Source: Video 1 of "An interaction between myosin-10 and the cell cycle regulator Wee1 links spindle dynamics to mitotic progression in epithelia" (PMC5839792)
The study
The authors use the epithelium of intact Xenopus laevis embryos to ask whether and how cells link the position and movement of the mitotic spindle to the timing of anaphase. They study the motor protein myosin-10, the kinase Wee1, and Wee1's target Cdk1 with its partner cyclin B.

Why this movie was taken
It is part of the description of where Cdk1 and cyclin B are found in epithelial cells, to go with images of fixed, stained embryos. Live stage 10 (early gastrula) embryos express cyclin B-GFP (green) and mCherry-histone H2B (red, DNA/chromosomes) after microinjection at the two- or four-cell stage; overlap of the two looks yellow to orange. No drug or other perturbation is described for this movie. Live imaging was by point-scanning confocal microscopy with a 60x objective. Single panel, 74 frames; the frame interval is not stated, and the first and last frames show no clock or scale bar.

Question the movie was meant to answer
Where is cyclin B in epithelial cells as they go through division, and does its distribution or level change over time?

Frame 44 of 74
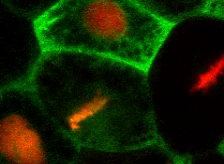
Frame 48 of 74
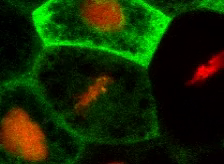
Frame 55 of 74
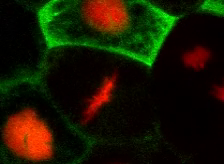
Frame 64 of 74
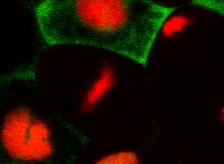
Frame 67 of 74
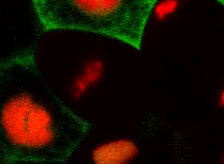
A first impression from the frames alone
Both cells hold an unsplit metaphase plate long after the cyclin B reporter is almost gone. Seen: the right-hand plate is nearly cyclin-free by about frame 44 but splits only around frames 52-54. The central plate is nearly cyclin-free by about frames 55-56, stays sharp and unsplit through frame 64, and separates around frames 69-70. Known: cyclin B and securin are both anaphase-promoting complex substrates, and cyclin loss normally begins in metaphase, so the order is expected. A long cyclin-poor plateau, repeated in two cells, is less expected. Inference: anaphase may wait on a second condition, such as securin loss, residual Cdk1 activity held down by Wee1, or spindle position, rather than on bulk cyclin level. Display clipping may hide residual cyclin.

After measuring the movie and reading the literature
Cyclin B fades minutes before chromosomes separate
In both of the two frog embryo cells that could be scored, the glowing cyclin B on the chromosomes fades to a few percent some minutes before the chromosomes part, an order of events that the paper's own video legend already states.

Needed first and not available: a securin or separase readout, Cdk1 activity, more cells, z-stacks and an unclipped detector range. Without them the cause of any delay is untested. One test I could run went partly against the claim: if about 10 grey levels are hidden below black, central cytoplasm could still hold about 21% of its metaphase cyclin B at frame 62, and the right cell's dim cytoplasm cannot be judged.

What is seen is narrower. In 2 of 2 scorable cells, cyclin B reporter on the metaphase plate falls to a few percent while the plate is still unsplit. Compared with earlier frames in which an interphase neighbour was equally bright, the central plate is at 5% by frame 56 and 1.4% by 62; the right plate is at 5.5% by 46 and 2% by 48. With 10 hidden grey levels, these become about 6% at frames 62 and 48; with 20, about 10%. The plates split at about frames 68 and 52. At 30 seconds per frame the lag is about 6 and 3 minutes without an offset, and about 3 and 2 minutes with one. Part of the sudden clearance at frame 55 is display drift shared by cells that are not dividing.

Loss of cyclin B during metaphase is established. Human work described it as essentially undetectable on entering anaphase, although later work found residual cyclin then. Cyclin also leaves chromosomes before cytoplasm in human cells, so a plate measurement may run ahead of the whole cell. Central metaphase lasts about 24 minutes here, n=1, against control medians near 350-380 seconds in the paper's figures. Reporter dose or imaging stress may therefore have stretched the interval; that is inference across experiments.

The authors already state the order: the Video 1 legend says that 'complete cellular depletion occurs before anaphase onset', and Fig. 3F shows it. Their model already links spindle contact, Wee1 and anaphase. Video 2 has no cyclin reporter. What remains new is a rough lag in two cells and a warning that the movie clips low values. The plate observation stands, whole-cell depletion is not proved from this file, and the proposed second condition is untested. Low interest.

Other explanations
1. Clipping hides residual cyclin and shortens the lag. For: black-level shifts; cytoplasm up to 21-35% at f62 in the central cell and unbounded in practice in the right cell. Against: plates remain at or below about 10% at f62 and f48 even with 20 hidden levels. About 35% that meaningful cytoplasmic cyclin persists close to the split; about 10% that the plate lag disappears.
2. Lag stretched by reporter expression or imaging stress. For: central compact-plate metaphase is about 24 min (f20 to f67), n=1, against group medians near 350-380 s and no control whisker above about 440 s in Figs 2 and 5D. Against: different experiments; cause (dose, light, temperature) untested. About 50%, not exclusive with the main explanation.
3. A second gate (securin, Wee1-held Cdk1, spindle position). For: in the paper, Wee1 inhibition shortens and dynamitin lengthens metaphase. Against: nothing in this movie measures these. About 15% as dominant cause.
4. Earlier split missed through tilt or focus. The central plate dims at f67-68 and the field shifts 9 px; an error of 1-2 frames is plausible, 6-12 is not. Below 5%.

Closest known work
NEAREST: PMC5839792 (opened; the source). Its Video 1 legend states the same order in the same movie. Left as new: only a rough plate-level lag in 2 cells and a clipping caveat.
PMC6706241 (opened in passages): describes Clute and Pines 1999 as finding cyclin B1 essentially undetectable at anaphase entry, but shows continued cyclin B1 degradation in anaphase in fly and human cells and cites 32% remaining in DLD-1. Same process, different organisms; the residual-cyclin result is a reason for caution here.
PMC11445581 (opened in passages): in human cells cyclin B1 leaves chromosomes, spindle and centrosomes before cytoplasm. Same metaphase loss; this alone would make a plate-based measure run ahead of the bulk.
PMC8280194, PMC10760073 (not opened, search openings only): securin and separase in oocyte meiosis.

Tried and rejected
Bleaching alone (interphase cells retain green through f51). Pure display change for the plate (brightness matching and offset test); not rejected for cytoplasm. Residual checkered green on plates at f58-66: about 1% of red, compatible with bleed or codec. Bottom cell: cyclin-poor from frame 1, later an oval nucleus, split not captured, so not scored. Using f72-73 cytoplasm windows as a bound: the fixed windows no longer lie inside the moved cell, so only the interior patch of a check was used, and it is after the split. Right-plate values after f60 are contaminated by a nearby bright edge. Top-cell brightness is an imperfect reference because its own cyclin may change. Frames 50-51 have no equally bright early reference, so no right-plate fraction is given there.

